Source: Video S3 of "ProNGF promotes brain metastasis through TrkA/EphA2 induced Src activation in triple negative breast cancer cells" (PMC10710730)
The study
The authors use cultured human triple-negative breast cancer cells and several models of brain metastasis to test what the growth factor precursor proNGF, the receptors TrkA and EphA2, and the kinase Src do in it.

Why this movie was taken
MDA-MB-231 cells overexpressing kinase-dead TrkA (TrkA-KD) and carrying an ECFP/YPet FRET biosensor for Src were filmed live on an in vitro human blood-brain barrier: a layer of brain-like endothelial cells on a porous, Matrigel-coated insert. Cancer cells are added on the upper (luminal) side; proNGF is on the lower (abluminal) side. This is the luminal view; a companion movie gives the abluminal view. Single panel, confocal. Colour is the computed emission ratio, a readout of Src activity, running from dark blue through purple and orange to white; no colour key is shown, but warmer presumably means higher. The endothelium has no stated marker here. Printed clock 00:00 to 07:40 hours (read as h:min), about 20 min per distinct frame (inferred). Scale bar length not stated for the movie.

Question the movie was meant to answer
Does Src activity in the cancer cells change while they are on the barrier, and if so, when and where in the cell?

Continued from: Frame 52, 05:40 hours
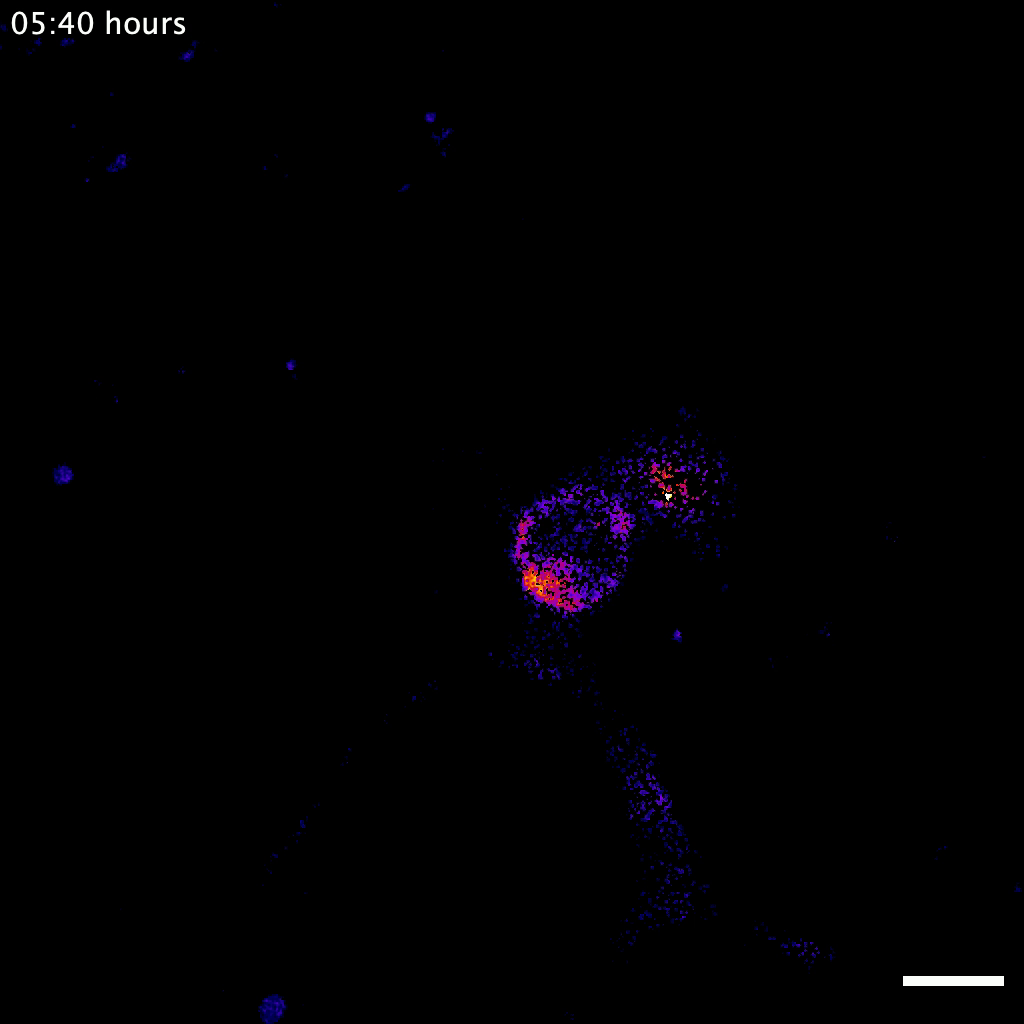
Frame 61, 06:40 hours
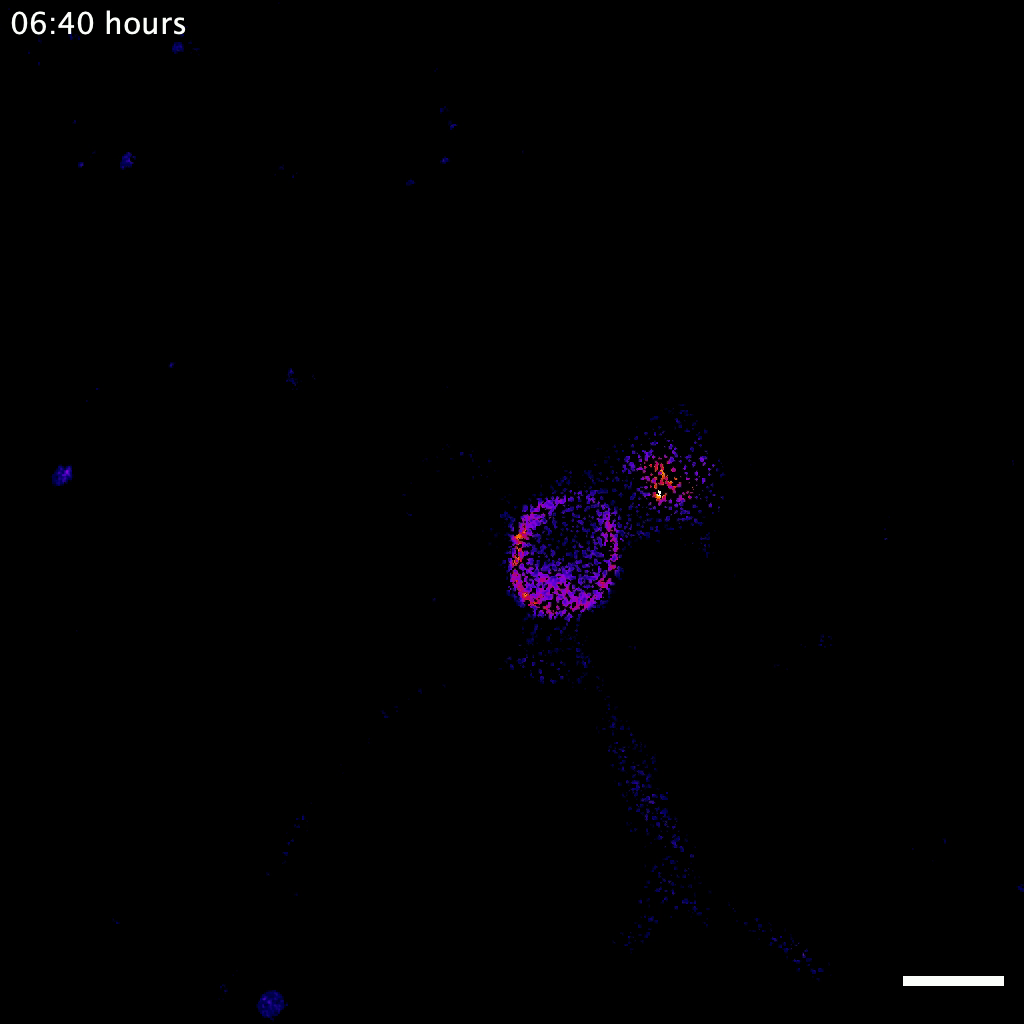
Src activity in the larger body falls from its peak at the far pole but spreads around the cell edge, so the body as a whole stays about as active as at 5 h 40 min. The strong patch drops sharply by 6 h and becomes a broader, moderate crescent. By 6 h 40 min the highest ratios lie in small spots along the outer flank, while the junction patch has become a thin band down the side facing the rounded cell. The local Src pool is probably dispersing along the cortex, with phosphatases resetting the sensor where it leaves. Signal beside a large, dim nucleus squeezed against the membrane could look similar.

The pole's loss came without visible advance of the branching structure, which stays in place and low, so high Src there did not announce extension or crossing in this plane.

The rounded cell shows an elongated active zone at 6 h that shortens to a small core, but its summed signal does not recover from the 5 h 40 min level. The shift in balance toward the larger body therefore holds. The low-ratio bridge persists, so whether these are two cells remains unsettled.

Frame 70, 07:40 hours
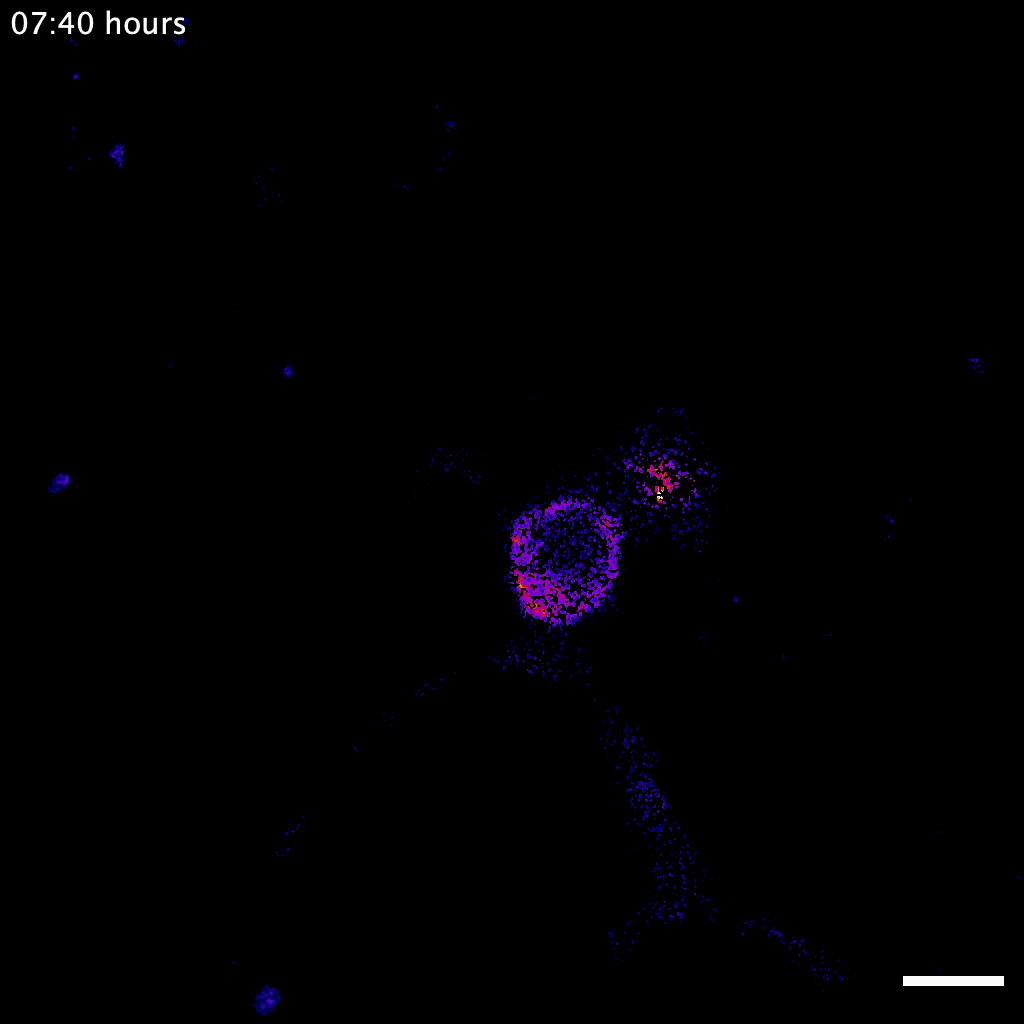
Src activity in the larger body changes little over this hour and remains about twice its level before 4 h. The outer-flank spots fade and moderate signal shifts slightly between the flank and the pole, being highest at the pole's outer corner at 7 h 40 min, but the peak never approaches that of 5 h 40 min. This looks like small local fluctuation around a steady balance of Src and phosphatases rather than renewed activation. The outer side of the pole keeps the highest average, which could mark a lasting adhesion site or a thicker rim of cytoplasm beside a nucleus.

Just beyond this pole, the branching structure and the finer strand still diverge from the same low-ratio base, as they have since 4 h. This favours processes of one spread cancer cell, either this body's own or those of a flat cell beneath it. Neither lengthens clearly.

The rounded cell's core brightens at 7 h 20 min, then almost disappears from the top of the scale. Over 7 h 40 min no crossing is visible in this plane, but the barrier-side view shows a highly active, spread cell whose end still lies under the larger body. Whether they are one crossing cell is unproven, and the part played by proNGF or kinase-dead TrkA cannot be judged here.

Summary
To cross brain endothelium, a cancer cell must attach, probe and remodel its adhesions, steps that Src promotes in other motile cells. The biosensor shows Src's local balance against phosphatases. Here that balance shifts in two touching bodies, probably two cells. In the rounded cell, activity jumps within 20 minutes, forms a compact core by 01:00 to 01:20 and stays high until 02:00. It then halves by 02:20 as the cell bulges, rebounds only partly around 03:00, and declines to a small, flickering core from 05:20. The larger body begins low, shows a brief rim hotspot at 02:20, then roughly doubles between 03:40 and 05:40. Its far pole peaks at 05:40; afterwards the signal spreads around the edge while the total stays high to 07:40. Low-ratio branching processes beyond that pole, traceable from the first hour and clear from 04:00, stay in place, so they are probably anchored. Neither body visibly crosses in this plane.

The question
Largely yes: the Src ratio changes in both bodies on the barrier, early in the rounded cell, in an off-centre zone away from the neighbour, and from 04:00 in the larger body, first at the pole facing the processes and later around the edge. The opposite trends argue against general bleaching or a change of gain. The companion abluminal view, on the same clock and apparently the same field, shows a sensor-bearing cell already below the barrier at 00:00, one end under the larger body. It spreads to almost three times its area, rises in activity from 02:20, and jumps to a lasting high at 04:00, when the larger body also rises. This fits one cell crossing beneath the larger body, with stronger Src activity on the brain side. It does not prove it: the larger body does not shrink as the lower cell spreads, and no link is seen through the barrier. The ratio is noisy, and without comparison cells on a barrier neither proNGF nor kinase-dead TrkA can be credited.

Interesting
First, the larger body and the cell beneath it rise together at 04:00. A shared cytoplasm could explain this, but so could a focus change, since the processes also become clear then; background specks did not brighten, so a simple gain change is unlikely. I am moderately sure of the timing and unsure of the cause. Continuous z-stacks with membrane and endothelial junction markers would decide it.

Second, the rounded cell loses its activity as the larger body gains it, and does not recover. Its faint trace in the abluminal view fades too, so it probably did not sink through. Contact signalling, for example through Eph receptors, could link the two cells, but independent change is as likely. Many touching and isolated cells could be compared, with EphA2 blocked.

Third, the larger body's highest Src activity sits beside the processes, which themselves stay low. This could mark an adhesion or invasive site, though thick cytoplasm beside a nucleus, or more sensor there, could mimic it. A phosphorylation-dead sensor, Src inhibition and paxillin or cortactin imaging would distinguish these.

